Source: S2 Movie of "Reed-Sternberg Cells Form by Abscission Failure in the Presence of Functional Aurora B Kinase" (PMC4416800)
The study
Cultures of these lines contain many small mononucleated cells and a minority of large cells with one or several nuclei (Hodgkin and Reed-Sternberg cells). The authors separate cells by size, film live cells and stain fixed cells to ask where the large cells come from.

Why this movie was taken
It is one of several recordings of single KMH2 cells followed through and after mitosis, chosen to show the different outcomes seen in the culture. The cells are untreated, and no fluorescent marker is used. It is a single-panel differential interference contrast (DIC) view, taken with a 63x oil objective. The followed cell starts as a small mononucleated cell; other cells lie around it. Frames are 2.5 min apart. The printed clock is hours:minutes:seconds, with zero at anaphase, and runs from -00:12:30 to 06:05:00. No scale bar is visible in the frames supplied.

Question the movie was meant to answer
What happens to this cell during and after mitosis, and what is its outcome by the end of the recording?

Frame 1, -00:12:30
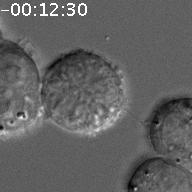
The followed KMH2 cell is in mitosis, shortly before its chromosomes separate. KMH2 is a Hodgkin lymphoma line, derived from B cells, that grows as loosely attached round cells, most of them small with one nucleus and a few large with one or several. In a normal division, the spindle aligns the chromosomes and anaphase pulls the sister sets apart. An actomyosin ring then constricts the cell between them, and a thin midbody bridge joins the daughters until ESCRT-driven abscission cuts it.

A large multinucleated cell could arise if chromosomes failed to segregate, if the furrow failed or regressed, if still-connected daughters merged again, or if unrelated cells fused. Following one cell for six hours after anaphase can tell these apart, because its daughters' ancestry is known.

Here the cell is nearly spherical and its interior is coarsely granular throughout, with no nuclear outline. The neighbour on the far side of the gap still shows a smooth, bounded nucleus, so the followed cell's envelope has probably broken down. The clock puts anaphase 12.5 min away, which fits prometaphase or metaphase, but unlabelled DIC does not resolve a clear chromosome plate. Fine projections roughen its surface, and it touches a large neighbour, so that contact must be kept distinct from any later link between sisters.

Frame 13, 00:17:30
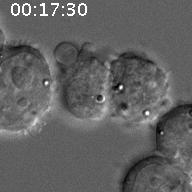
The cell has cleaved into two daughters, so the furrow did not fail to form; the chromosomes themselves are not resolved. It was still round at -00:02:30, then lengthened and began to indent at 00:00:00, as in anaphase. By 00:02:30 an actomyosin ring had presumably pinched it to a narrow neck between two lobes of similar size. Refractile granules, probably lipid droplets, were shared unequally: about six to eight went to the daughter that settles toward the cell cluster, and only two or three to its sister.

As the furrow closed, the daughters blebbed vigorously, first at the ends away from the neck and by 00:07:30 also beside the furrow. This is common in late cytokinesis: cortical tension raises pressure, and membrane bulges where the cortex is weak. At 00:17:30 small blebs persist on both daughters, and the one beside the large neighbour carries a large smooth bleb.

The sisters swung and pressed back together from about 00:07:30, and now lie flattened against each other with a distinct boundary between them. This is contact, not evidence of re-fusion. A midbody bridge probably persists, but none is resolved, so abscission cannot be judged. Neither daughter yet shows a clear nuclear outline or nucleoli like those of the large neighbour, consistent with nuclei still rebuilding.

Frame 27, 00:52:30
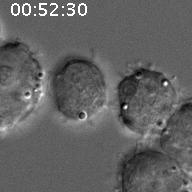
The daughters are moving apart and returning to interphase, and neither shows any sign of re-fusing. They stayed pressed together until about 00:30:00, then rounded off and lost their broad contact, and by 00:47:30 a clear gap lay between them. At that point one daughter tapered toward its sister, as if pulled by a thin bridge. A midbody tether may therefore persist, since DIC can miss one and a gap does not prove abscission.

The cortex has calmed: the large bleb was gone by 00:22:30, while small blebs and ruffles lasted until about 00:30:00. Smoother surfaces with fine projections followed, probably as the cortical actin re-formed.

The nuclei are probably rebuilding and expanding. A curved boundary now marks off much of the interior of the daughter touching the cell cluster. Beside it, on the sister-facing side, is a smaller round body, which could be a vacuole, an organelle-rich pocket or a micronucleus; without a DNA stain its identity is open.

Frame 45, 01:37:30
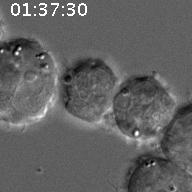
The separation was temporary: the sisters have come back together, but they have not fused. The gap seen at 00:52:30 had shrunk to a slit by 01:07:30, and they have stayed close since, with only slight parting and shifting. They now touch with both cell borders still traceable along the contact. A surviving midbody bridge could keep them this close, but so could adhesion or chance movement of loosely attached cells; in another KMH2 recording, sisters that divided successfully also stayed side by side for more than a day. Thin ruffled material fills the cleft at one edge of the contact, and it could be membrane folds or hide a bridge.

The daughter farther from the cluster has probably re-formed an interphase nucleus. A bounded outline with a notch in one side appears at 00:57:30, and between 01:27:30 and 01:35:00 curved outlines recur with a fine line across the cell below them. A notched or lobed nucleus would fit, as would envelope folds. Its sister's nuclear edge is less clear. The small round body there is seen until 00:55:00, again at 01:12:30, and faintly in the same place now, so it may be moving in and out of focus; its identity remains open.

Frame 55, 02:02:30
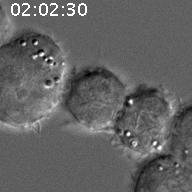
The sisters remain in contact but separate, and the daughter beside the cluster now looks like a cell with a rebuilt interphase nucleus. From about 01:45:00 a curved boundary, probably its nuclear envelope, recurs in its interior and is sharpest at 01:47:30 to 01:50:00. The nucleus appears to sit off-centre, leaving a crescent of cytoplasm facing the sister. Refractile droplets form a row along this daughter's lower edge at 01:47:30, and from 01:52:30 they line much of the sister-facing crescent. They were probably excluded by the nucleus and carried there along microtubules, although some may simply have come into focus. The earlier small round body lay in this same region but is no longer distinct, which weakly favours a cytoplasmic pocket over a micronucleus.

Both daughters keep extending and withdrawing ruffles and fine projections, so their cortical actin is active. By 02:02:30 a thin strand runs from the other daughter's edge to its sister. It could be a midbody bridge, a filopodium or the edge of a membrane fold. That daughter has also drawn close to the large unrelated neighbour, but their borders remain distinct, with no sign of fusion.

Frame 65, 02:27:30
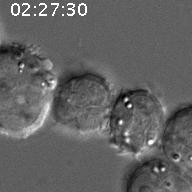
The daughters remain two adjacent interphase cells, and nothing shows cytoplasm merging between them. The strand seen at 02:02:30 was no longer evident by 02:07:30, which favours a transient projection over a lasting bridge, although a thin midbody tether could lie out of focus. Ruffled membrane still spans part of the narrow cleft, so abscission remains unproven.

The daughter beside the large neighbour is probably organising its nucleus. A fine line crosses its interior at 02:15:00 and again at 02:22:30 to 02:27:30, beneath a curved outline. It may be the nucleus's lower edge or a fold in the envelope of a lobed nucleus; it does not establish two nuclei.

In its sister, droplets spread around a rounded, droplet-poor centre from 02:07:30 to 02:20:00, then lie mostly on the sister-facing side again by 02:27:30. This is consistent with cytoplasmic transport around an off-centre nucleus, with a loose polarity rather than a fixed one. The large neighbour ruffles and blebs at its edge again, as it did around 01:55:00, showing local cortical remodelling, but its border with the daughter remains distinct.

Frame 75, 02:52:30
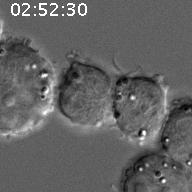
The two daughters remain separate interphase cells, now more motile and shape-changing than merely round. The daughter beside the cluster pushed out a ragged, ruffled lobe at about 02:35:00 and had largely drawn it in by 02:40:00. It has since shifted alongside its sister, opening space from the lower cluster cell. The other daughter now tapers to a corner capped by a small ruffled tuft, and its gap from the large neighbour has widened, which argues against fusion there. Local actin protrusion and cortical contraction probably drive these changes.

The sisters' facing borders stay traceable through each close contact. Long, fine projections now rise near the cleft, but they run into the medium rather than visibly joining the cells, so they are more likely filopodia or retraction fibres than a bridge. A hidden midbody tether remains possible.

The line inside the daughter near the large neighbour comes and goes: it is seen at 02:37:30, 02:40:00 and 02:47:30 but is not clear at 02:52:30. That behaviour suits a nuclear edge or envelope fold drifting through the focal plane better than a wall between two nuclei. In its sister, most droplets still favour the sister-facing side.

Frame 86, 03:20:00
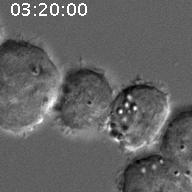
The sisters stay separate interphase cells, and the clearest change is internal: droplets in the daughter beside the cluster gather from scattered positions into a group on the sister-facing side by 03:20:00. This supports the polarity noted earlier. Transport toward a centrosomal region beside an off-centre nucleus is a plausible cause, though no centrosome is visible and some droplets may have moved into focus. This daughter has also withdrawn its long projections and rounded up.

In the other daughter, the fine line is clear at 02:55:00 and returns repeatedly until 03:17:30, below curved outlines, then is lost again. It is therefore probably a real nuclear edge or envelope fold passing in and out of focus; two nuclei are still not shown. Its corner tuft is gone, and its gap from the large neighbour has closed again, with a thin projection reaching that way at 03:15:00. Their borders remain distinct.

The sisters' contact tightens and loosens without cytoplasm visibly merging. Ruffled material at its lower edge could still hide a midbody tether.

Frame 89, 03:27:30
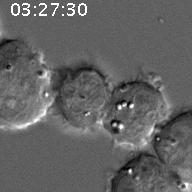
The daughters are still separate interphase cells, and the one beside the large neighbour now shows its nucleus more clearly. The line in its lower half reappears at 03:25:00. By 03:27:30 it seems to continue into a curved outline around one broad, rounded area, with two small droplets just outside it. This favours the lower edge of a single large nucleus over a wall between two, although one focal plane cannot exclude lobes. A small central spot persists in all the frames and could be a nucleolus, an envelope fold or an overlying granule.

This daughter flattens against the large neighbour at 03:25:00, then its main body rounds up, leaving a thin, shadowed sheet in the cleft. The sheet is probably a membrane flap held by adhesion, since the cell bodies remain distinct and no contents visibly mix.

Its sister's droplets split into two groups but stay on the sister-facing side, opposite a curved, probably nuclear, outline, so that polarity holds. It also ruffles on its outer edge. The sisters' border persists, and the bright knot at its lower end could still conceal a midbody tether.

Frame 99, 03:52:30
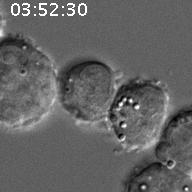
The sisters remain separate interphase cells, and the one beside the cluster keeps its internal polarity. Its two droplet groups spread from about 03:35:00 into a loose arc along the sister-facing cytoplasm, while a rounded, probably nuclear outline lies opposite, clearest at 03:45:00 to 03:47:30. An off-centre nucleus confining organelles to a cytoplasmic crescent would explain this, with microtubule transport shuffling droplets within it; their changing light-dark appearance probably reflects focus.

In the other daughter, a curved outline now lies toward the upper, sister-facing side, with small droplets near the large neighbour. This fits an off-centre nucleus too, but still cannot exclude lobes. The central spot I considered a possible nucleolus does not stay put, so a mobile granule is more likely.

The thin sheet beside the large neighbour is gone by 03:32:30, and that neighbour's edge is smoother, consistent with a transient membrane flap rather than fusion. The sisters' border remains traceable, but ruffles at both ends of the contact could still hide a tether.

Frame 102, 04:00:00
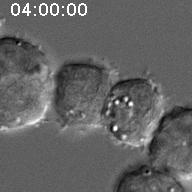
The sisters remain separate interphase cells, but the one beside the large neighbour has changed shape, from rounded to almost square by 04:00:00, with flattened sides facing its sister and that neighbour. Adhesion at both contacts, combined with local cortical tension, could stretch it this way. A pale strip now lies along its sister-facing side, probably thin, overlapping cell margin. The sister's dark border is still traceable beside it, so the broader contact does not show fusion, but neither does it rule out a hidden tether.

Inside this daughter, droplets are no longer seen near the large neighbour. They appear toward the lower, sister-facing side at 03:55:00 and near its lower edge by 04:00:00, so its organelle arrangement is less fixed than I implied; transport, cell rotation or focus could explain this.

Its sister keeps most droplets in the sister-facing arc, around a droplet-poor patch of unknown identity, with a few now along its lower edge. It also presses closer to the cluster, where the borders remain distinct.

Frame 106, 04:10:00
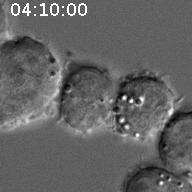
The sisters remain separate interphase cells, and the square shape proved transient. The daughter beside the large neighbour rounds up by 04:02:30, within one frame interval, as cortical tension probably overcomes weak adhesion. The pale strip along its sister-facing side is lost too, which supports overlapping margin rather than merging. By 04:10:00 it has flattened again, now against the large neighbour, but a sharp border separates them.

When rounded, this daughter shows nested curved outlines around a broad central area, clearest at 04:02:30 and 04:07:30. They fit one large interphase nucleus, although lobes remain possible. Droplets sit around it, one near the neighbour from 04:05:00 and a smaller one facing the sister, so organelles have not settled on one side.

Its sister keeps most droplets in the sister-facing arc while ruffling its outer edge. The sisters' contact has narrowed to a cleft containing small granules and ruffled membrane. These could include a midbody or its remnant, but no continuous bridge is resolved.

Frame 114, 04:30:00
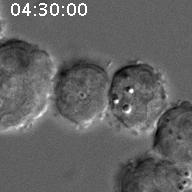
The sisters remain separate interphase cells, and their contact has tightened again without fusion. They press closely together from about 04:20:00, yet a sharp border still runs between them at 04:30:00. Granular, ruffled material at its lower end means a tether still cannot be excluded.

The daughter beside the cluster shows its polarity most clearly at 04:17:30 to 04:20:00, when a broad curved outline, probably one off-centre nucleus, lies opposite the sister-facing droplets. Fewer droplets are visible by 04:30:00, either because some left focus or because some clustered or merged; no merger is resolved. This daughter ruffles at its outer shoulder, tapers toward the cluster around 04:22:30, then rounds up, consistent with continuing actin protrusion and cortical contraction.

Its sister is ruffled until 04:22:30, then becomes smoother and rounder, with a narrow gap now separating it from the large neighbour. Its peripheral droplets are lost from view, and a small central ring appears only at 04:30:00. A granule above or below the nucleus is likelier than a nucleolus.

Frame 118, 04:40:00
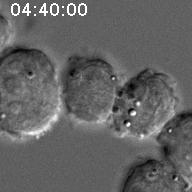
The daughter beside the cluster now gives the best view yet of its interphase nucleus. At 04:35:00 a continuous, elongated outline, slightly indented on its outer side, lies in the half of the cell away from the sister; at 04:37:30 to 04:40:00 a rounded upper part and a long edge remain visible. This favours one off-centre nucleus, probably indented or lobed, although separate nuclei at other depths cannot be excluded. Droplets occupy the remaining sister-facing cytoplasm. They increase from three distinct ones at 04:30:00 to at least six by 04:32:30, so their earlier decline was probably loss of focus rather than merging.

This daughter also ruffles along its upper and outer margin and slips lower against its sister, opening a notch at the top of their contact. The sister ruffles near the large neighbour, and a curved, probably nuclear outline shows within it at 04:37:30. Its central ring does not persist, as expected of a granule. From 04:37:30 a small refractile bead sits in or beside the notch, at this sister's edge; it could be a droplet close to the membrane or a midbody remnant. The remaining contact shows no merging, although its lower part could still hide a tether.

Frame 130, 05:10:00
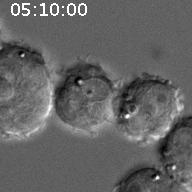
The sisters part again after hours of close contact, so they are still two bodies with their own borders. They stay pressed together, with flattened facing sides at 05:00:00 to 05:05:00, then round off and open a narrow gap by 05:10:00, probably as cortical tension overcomes weak adhesion. Parting does not show that abscission is complete, because a slack, thin bridge could span such a gap. No strand crosses the lower contact where I suspected a hidden tether, but a small ruffled knot remains at the gap's upper end. It could be membrane folds or a midbody remnant.

The daughter beside the large neighbour reveals a bounded, oval area on its upper, sister-facing side. Its lower line recurs at 04:45:00, 04:52:30 to 04:55:00 and 05:05:00, and by 05:10:00 a curved upper edge encloses it, with a small dark spot inside. A smaller nucleus, a deep lobe or an envelope fold fits this as well as one broad, rounded nucleus does.

Its sister keeps its droplets on the sister-facing side, although fewer are in view after 04:50:00, and ruffles along its outer edge.

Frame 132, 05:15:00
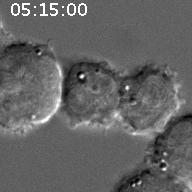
The sisters have come together again without visibly fusing: the gap of 05:10:00 narrows to a touch by 05:12:30 and is a broad contact by 05:15:00. The daughter beside the cluster now narrows toward its sister into a droplet-filled lobe, while a rounded, probably nuclear outline stays on its outer side. A surviving bridge drawing the cells together could explain the quick return, but so could adhesion and actin-driven protrusion. The sister's curved edge remains traceable and the droplets stay on their own side, so cytoplasmic mixing is not shown. A ruffled knot marks the lower end of the contact, but no bridge is resolved.

The other daughter becomes squarer and spreads a ruffled lower margin. Its oval area loses its sharp lower line; by 05:15:00 two adjoining rounded outlines appear, with a large droplet near the notch between them. A lobed or indented nucleus would fit, as would overlapping folds, and two nuclei remain unproven. The large neighbour presses close, but its border stays sharp.

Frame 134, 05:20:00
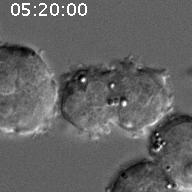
The sisters are probably starting to re-fuse: for the first time, the border between them is lost along part of their contact. By 05:17:30 their upper margins run together in one shallow saddle, and the cluster-side daughter's droplets already string across the neck below it. By 05:20:00 the saddle has flattened into an almost continuous ruffled edge, no membrane is traceable below it, and two or three droplets lie at or past the line of the old border. This suggests shared cytoplasm. Below, a notch and a short stretch of border remain, so any opening is partial.

An uncut midbody bridge that widened as its membrane regressed would explain this fast change, and published work on Hodgkin lines attributes giant cells to incomplete cytokinesis and re-fusion of tethered sisters (PMC5432067). The earlier reunions are weaker evidence, because fully divided KMH2 sisters also stay in contact. DIC cannot yet exclude one cell overlapping the other: in another KMH2 recording, sisters shared one outline for hours and later rounded up apart. A lasting loss of the border with a change to one cell shape is the test.

Faint nuclear outlines remain on both sides, so any merging involves cytoplasm rather than nuclei. The large neighbour keeps its own border.

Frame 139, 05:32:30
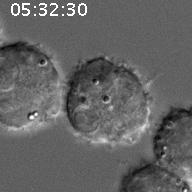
The sisters have re-fused into one large cell, so the partial opening of 05:20:00 was most likely the start of true merging. The lower notch and last stretch of border are lost by 05:22:30, apart from a faint dimple at 05:25:00, leaving a single outline with no membrane traceable across it. The joined cell then shortens from an oval about 1.4 times longer than wide at 05:22:30 to nearly round by 05:32:30, at about 1.2. Once their cytoplasm joined, a shared contractile cortex probably pulled the two bodies together. The rounded cell is about 1.4 times as wide as either daughter was, and the border does not return. Sisters that merely looked fused in another KMH2 recording stayed an elongated pair, so rounding argues strongly against simple overlap here.

The nuclei probably remain separate. A curved outline about a third of the cell's width sharpens from 05:27:30 near the large neighbour, and another rounded outline with a dark spot is visible on the other side at 05:30:00, with droplets between. This would make the cell binucleate, like a Reed-Sternberg cell, although the first outline is small enough to be only a lobe.

Incomplete abscission fits best, though no midbody bridge was resolved. The large neighbour stays separate.

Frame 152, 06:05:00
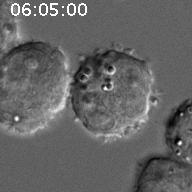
The re-fused cell stays single until the recording ends, so the merger lasts and overlap is now unlikely. For more than 40 min no separate outlines have returned, and from 05:35:00 the cell stays nearly round, as expected of one cortex around shared cytoplasm. Small ruffles and blebs show that its actin is still active.

Inside, a rounded, probably nuclear outline recurs near the large neighbour, sharpest at 05:37:30 and still visible at 06:05:00. It spans about a third of the cell, so it could be a small nucleus or one lobe. A broader curved outline lies on the other side at 05:42:30 to 05:57:30. Two nuclei remain likely, but DIC cannot exclude lobes. From about 05:47:30 the droplets gather in the upper cytoplasm, perhaps through transport around shared centrosomes. Fine lines run among them at 05:37:30 to 05:42:30, and from them down through the middle of the cell at 05:50:00 to 05:57:30. These could be the larger nucleus's edge, microtubule bundles or leftover membrane; the middle line is not a clear border by 06:02:30, and the outer edge stays that of one cell.

The large neighbour touches the cell but keeps its border. This cell therefore divided, then its daughters re-fused after about 5 h 20 min into one large, probably binucleate cell, most plausibly through incomplete abscission.

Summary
KMH2 cells normally divide by segregating their chromosomes, furrowing with an actomyosin ring and cutting the midbody bridge by abscission. The followed cell, mitotic at -00:12:30, lengthened and indented at 00:00:00 and had cleaved to a narrow neck between two similar lobes by 00:02:30, sharing its refractile droplets unequally. Its daughters blebbed until about 00:30:00 and separated visibly by 00:47:30. They came back together by about 01:07:30 and then alternately tightened and loosened their contact for hours. Meanwhile they returned to interphase: outlines that were probably nuclear appeared, and one daughter kept most of its droplets in its sister-facing cytoplasm.

A gap opened again at 05:10:00 and closed by 05:15:00. The sisters' shared border began to disappear at 05:17:30 to 05:20:00 and was essentially gone by 05:22:30. The joined cell became nearly round by 05:32:30, probably through contraction of its shared cortex, and stayed single until 06:05:00. Incomplete abscission followed by widening of a surviving bridge best explains this and agrees with published work on Hodgkin lines (PMC5432067), but here that mechanism is inferred.

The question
The cell divided into two daughters, which re-fused with each other about 5 h 20 min after anaphase into one larger, probably binucleate cell. Two daughters are seen until 05:15:00, with clear gaps around 00:47:30 and at 05:10:00; the border is lost from 05:17:30 to 05:22:30, and a single outline lasts to 06:05:00. Failed furrowing and fusion with an unrelated cell do not explain this outcome. Loss of a DIC border alone would not prove fusion: in another KMH2 recording of the study, sisters shared an outline for hours and then rounded up as two cells. That pair stayed elongated, usually 1.3 to 1.7 times longer than wide, whereas this cell shortened from about 1.4 to about 1.1, which makes true fusion much the likelier reading.

The mechanism and nuclear count are answered only partly. No midbody bridge was resolved, so re-fusion after complete abscission cannot be excluded, and outlines seen in unlabelled DIC cannot prove two nuclei or rule out lobes.

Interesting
1. Fusion was confined to the sisters. The large neighbour repeatedly pressed against one daughter but kept its border, and sisters in two other KMH2 recordings stayed in contact for a day or more without fusing. Neither adhesion nor kinship is therefore enough, which points to a retained link; confidence is moderate from single cells. In an HDLM2 recording of the same study, sisters still joined by a midbody lost their furrow within a few minutes, about 40 min after anaphase. The border was lost here at a similar speed but hours later, so a bridge may survive for very different times. Test by imaging tubulin, membrane and ESCRT-III, cutting bridges by laser, and mixing cells of two labels.

2. The re-fused cell is as wide as its mitotic mother and about 1.4 times as wide as each daughter. Two spheres of daughter width would make a sphere only about 1.26 times as wide, so the re-fused cell may be flattened or may have gained volume. Width alone therefore does not show that the mother's volume was restored; confidence is low from one focal plane. Test with three-dimensional volume tracking over further cycles.

3. The daughters differed inside from the start. At cleavage the one that settled beside the cluster took about six to eight visible droplets and its sister two or three, and it kept more in view for most of the recording, mostly facing its sister. The other showed a notched outline early and later an oval area with a recurring sharp lower edge. Organelles may thus be shared unequally at cytokinesis, and that nucleus may be lobed. Confidence is low to moderate because focus varied. Test with lipid dye and centrosome, histone and lamin markers.

